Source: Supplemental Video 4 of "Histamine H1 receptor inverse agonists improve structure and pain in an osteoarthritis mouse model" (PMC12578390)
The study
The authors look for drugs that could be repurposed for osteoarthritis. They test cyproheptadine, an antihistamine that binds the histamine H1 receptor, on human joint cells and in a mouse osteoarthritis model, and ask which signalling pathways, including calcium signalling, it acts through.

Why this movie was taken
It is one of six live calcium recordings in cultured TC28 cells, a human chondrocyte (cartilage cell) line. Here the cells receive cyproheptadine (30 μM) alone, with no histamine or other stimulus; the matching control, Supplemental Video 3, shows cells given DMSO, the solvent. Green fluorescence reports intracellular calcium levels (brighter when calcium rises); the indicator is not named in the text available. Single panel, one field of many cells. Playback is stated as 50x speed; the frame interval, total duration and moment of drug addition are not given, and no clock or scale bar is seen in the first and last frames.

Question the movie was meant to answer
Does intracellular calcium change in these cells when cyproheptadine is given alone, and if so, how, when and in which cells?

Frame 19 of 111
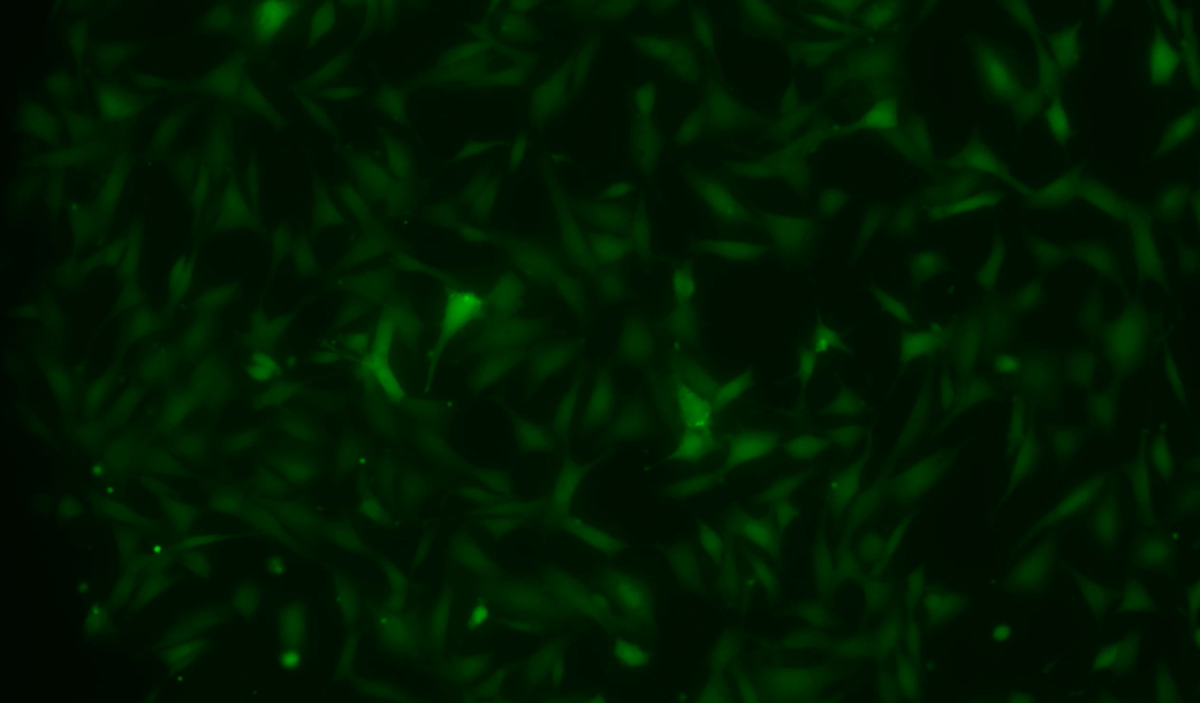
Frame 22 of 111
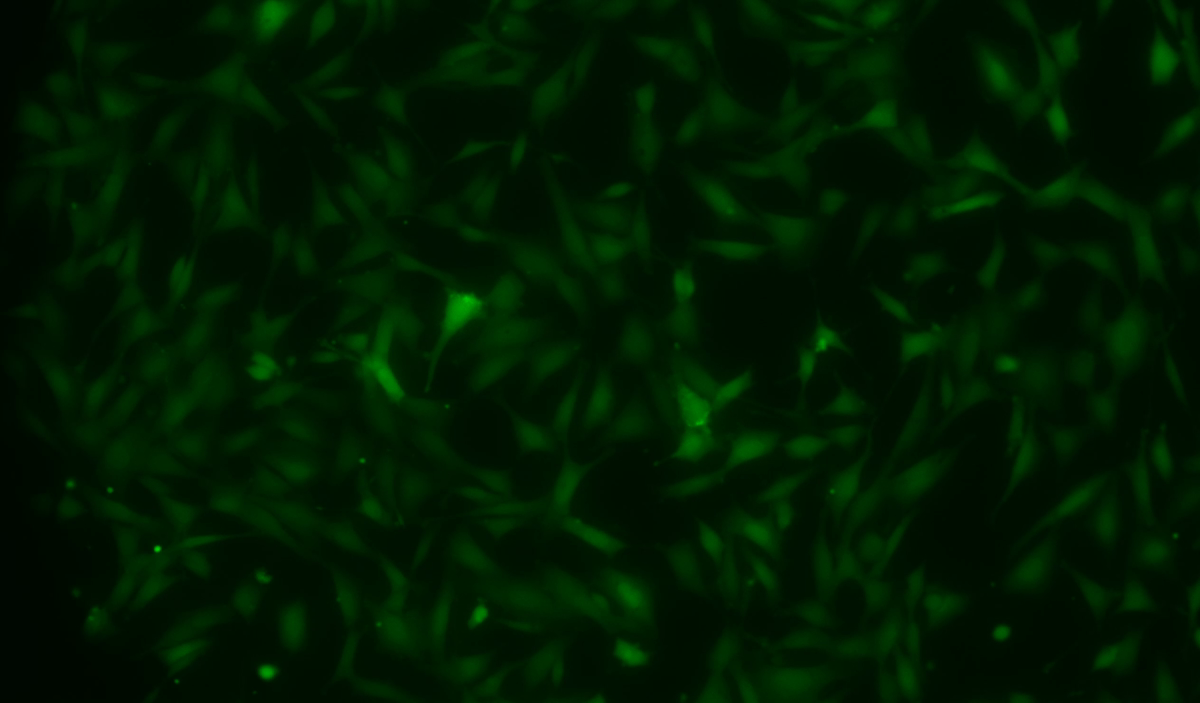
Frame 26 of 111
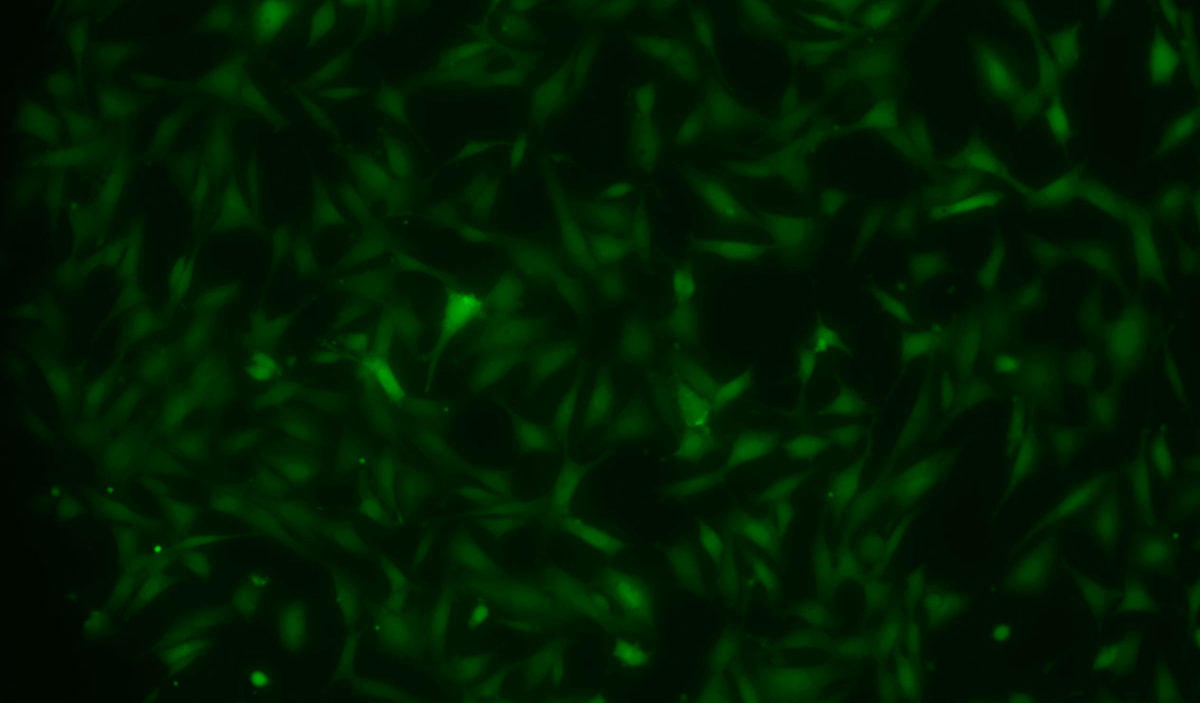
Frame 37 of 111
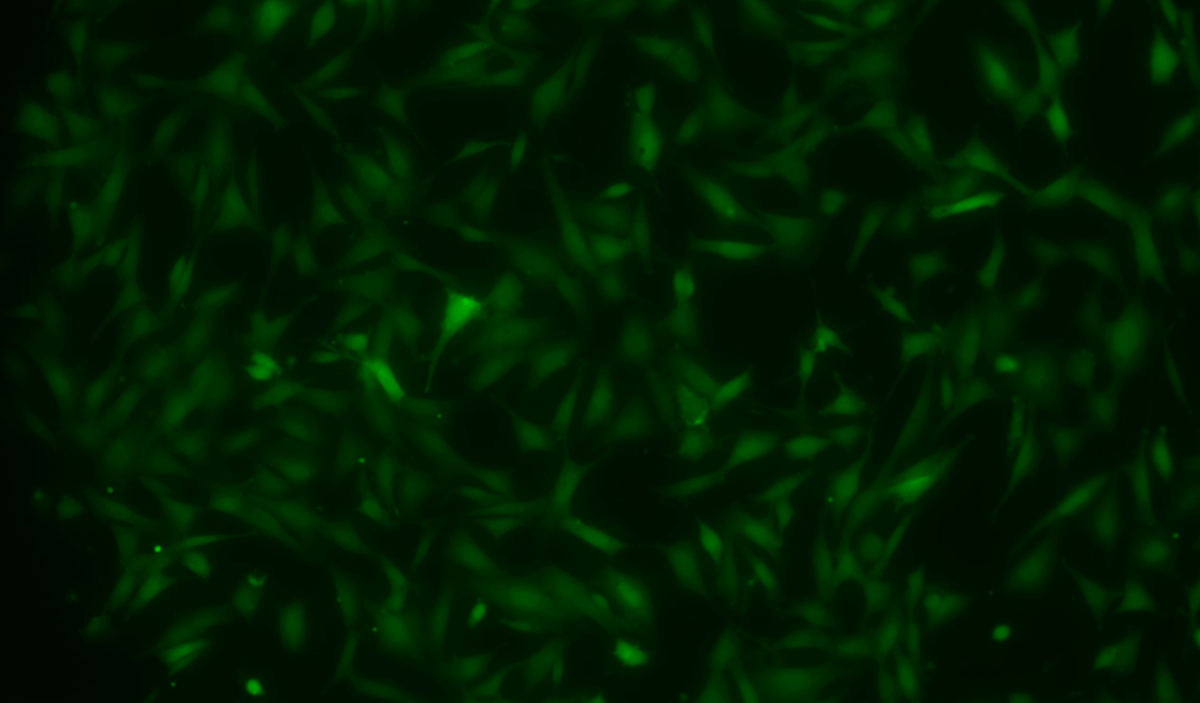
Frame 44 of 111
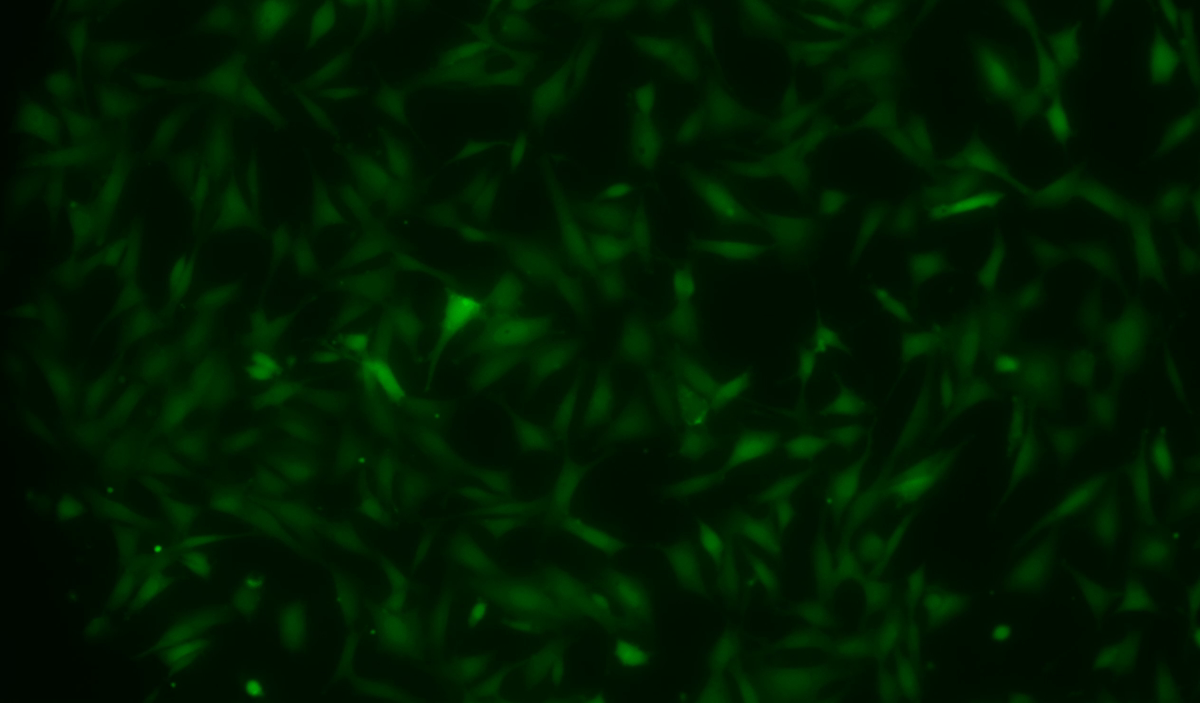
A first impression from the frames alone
Cyproheptadine alone is followed by a slow, modest, nearly synchronous calcium rise across the culture. Seen: resting cells brighten together from about frames 16-17, four or five frames after loose bodies are swept through the medium. By the notes' measurements, the typical cell is half-way up near frame 22, peaks about 46% above its earlier level at frames 30-34, and about 92% of 260 cells pass +20%. The typical DMSO cell dims slightly at this stage. Known: an H1 inverse agonist should not raise calcium through Gq, while cationic amphiphilic antihistamines can release lysosomal calcium in other cells. Inference: an off-target or organelle action such as lysosomal release, ER leak or slowed ER pumping. This is one recording, and the addition frame is inferred.

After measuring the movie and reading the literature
Antihistamine alone briefly raises calcium in cartilage cells
About 20 seconds after the antihistamine cyproheptadine is added, most cartilage cells in the one recording slowly brighten by about half and fade again over roughly two minutes; the paper already plots this rise but credits it to the histamine receptor without a direct test that I could find.

The cause of this rise cannot be tested with these movies: none uses calcium-free medium, an organelle calcium sensor or H1-deficient cells. What can be tested is whether the rise is real, and it is.

In Video 4, 88% of 275 cell spots brighten by more than 20% at frames 30-34, median +45%. Other background choices give 82-93% and 35-64%. The rise begins near frame 17, is half complete at 22, peaks near 30 and is half gone by 51. With 3 s frames and a 30 s baseline, that is onset about 18 s and peak about 60 s after addition. Half-rise times have an interquartile range of about 7 s with no direction across the field, although amplitude is larger towards the bottom.

Drift, focus, saturation and repeated frames are clean. Cell-free areas rise slightly, far less than cells. In the DMSO movie 4% of 276 spots pass the same threshold, while the measure readily finds the histamine and thapsigargin responses. No other movie shows cyproheptadine added alone.

It is not new. Figure 6G plots the same height and timing, n = 3, P < 0.05, though its three areas vary widely. The text reports the increase.

The authors call it inverse agonism and suggest a feedback loop. That is awkward: inverse agonism predicts less IP3, and in HeLa cells H1 inverse agonists damped resting oscillations seen with the same dye. I found no experiment linking this rise to H1. The first reader's off-target or organelle reading is plausible, and related antihistamines raise cytosolic calcium, but H1, membrane entry and dye pH effects are not excluded.

One comparison deserves a test. Thapsigargin peaks at +197%, but about +34% after one hour of cyproheptadine, with a transient hump resembling cyproheptadine alone (r = 0.92). Lysosome-acting agents elsewhere release store calcium yet limit store-operated entry. So Figure 6H might reflect blocked entry or a part-emptied store rather than better ER retention. Against this, the Video 6 hump is later, slower and patchier, hump correlations are weak evidence, and cyproheptadine given with ionomycin left that response unchanged.

Verdict: observation confirmed and already published; cause untested; the remaining interest is a modest challenge to the authors' explanation.

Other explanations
1. Direct entry through a plasma-membrane channel: about 17%. Not excluded, no calcium-free test.
2. The paper's account (H1 inverse agonism with feedback): about 15%. For: H1 knockdown copies several long-term effects, and histamine is blocked. Against: I found no knockdown test of this rise; no initial dip is seen; feedback must overshoot within a minute.
3. Drug fluorescence, pH effect on dye, or dye redistribution: about 8%. For: cell-free signal rises slightly. Against: signal falls below baseline, with drug presumably still present; pretreated movies do not start abnormally bright (means 20.9 and 25.4, others 21.7-25.3). The test of rise against starting brightness decided nothing. A pH effect is not excluded.
4. Flow or addition artefact: about 3%. Floating bodies do move at frames 12-20, but DMSO addition gives no rise.
5. Focus or drift: about 1%.
6. Chance in one well: about 1%, given Fig 6G.

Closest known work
Nearest: PMC12578390 (source, opened), Fig 6G: the same rise, averaged. Left as new: only the per-spot count and synchrony in one movie, and a different untested reading of the cause.
PMC9989825 (opened): terfenadine and ebastine raise cytosolic calcium in HeLa cells, significant at 5 min, the first sample; P2RX4-dependent lysosomal release is invoked. Same direction and drug class; different drugs, cells, slower sampling, toxic doses.
PMC7355758 (opened): H1 inverse agonists damp resting Fluo-8 oscillations in HeLa cells, the opposite direction; 3 h pretreatment, other drugs.
PMC7860125 (opened): GPN, LLOMe and nigericin give lagged transient rises, ER depletion and little store-operated entry. Similar form; different agents; its authors say a role for lysosomes is unclear.
PMC3402501 (opened): cyproheptadine acts via sigma-1 receptors independently of H1; no calcium rise in the passages found.
PMC5643495 (opened): approved drugs inhibiting store-operated entry; cyproheptadine not among the ten tested.
PMC13411022 (opened, no passage matched the search words): abstract says H1 agonists raise calcium in pancreatic cancer cells.

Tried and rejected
Rejected as causes: drift, focus change, saturation, repeated frames, whole-field brightening, vehicle addition. A spread in timing across the field was sought and not found in the main movie; the same test finds gradients in Videos 5 and 6, so it can detect one. Rise against starting brightness, meant to test additive drug fluorescence, was inconclusive (r = -0.27; robust slope 0.12). The exact size and responder share depend on background choice. Not testable here: store identity, H1 dependence, calcium entry, pH.

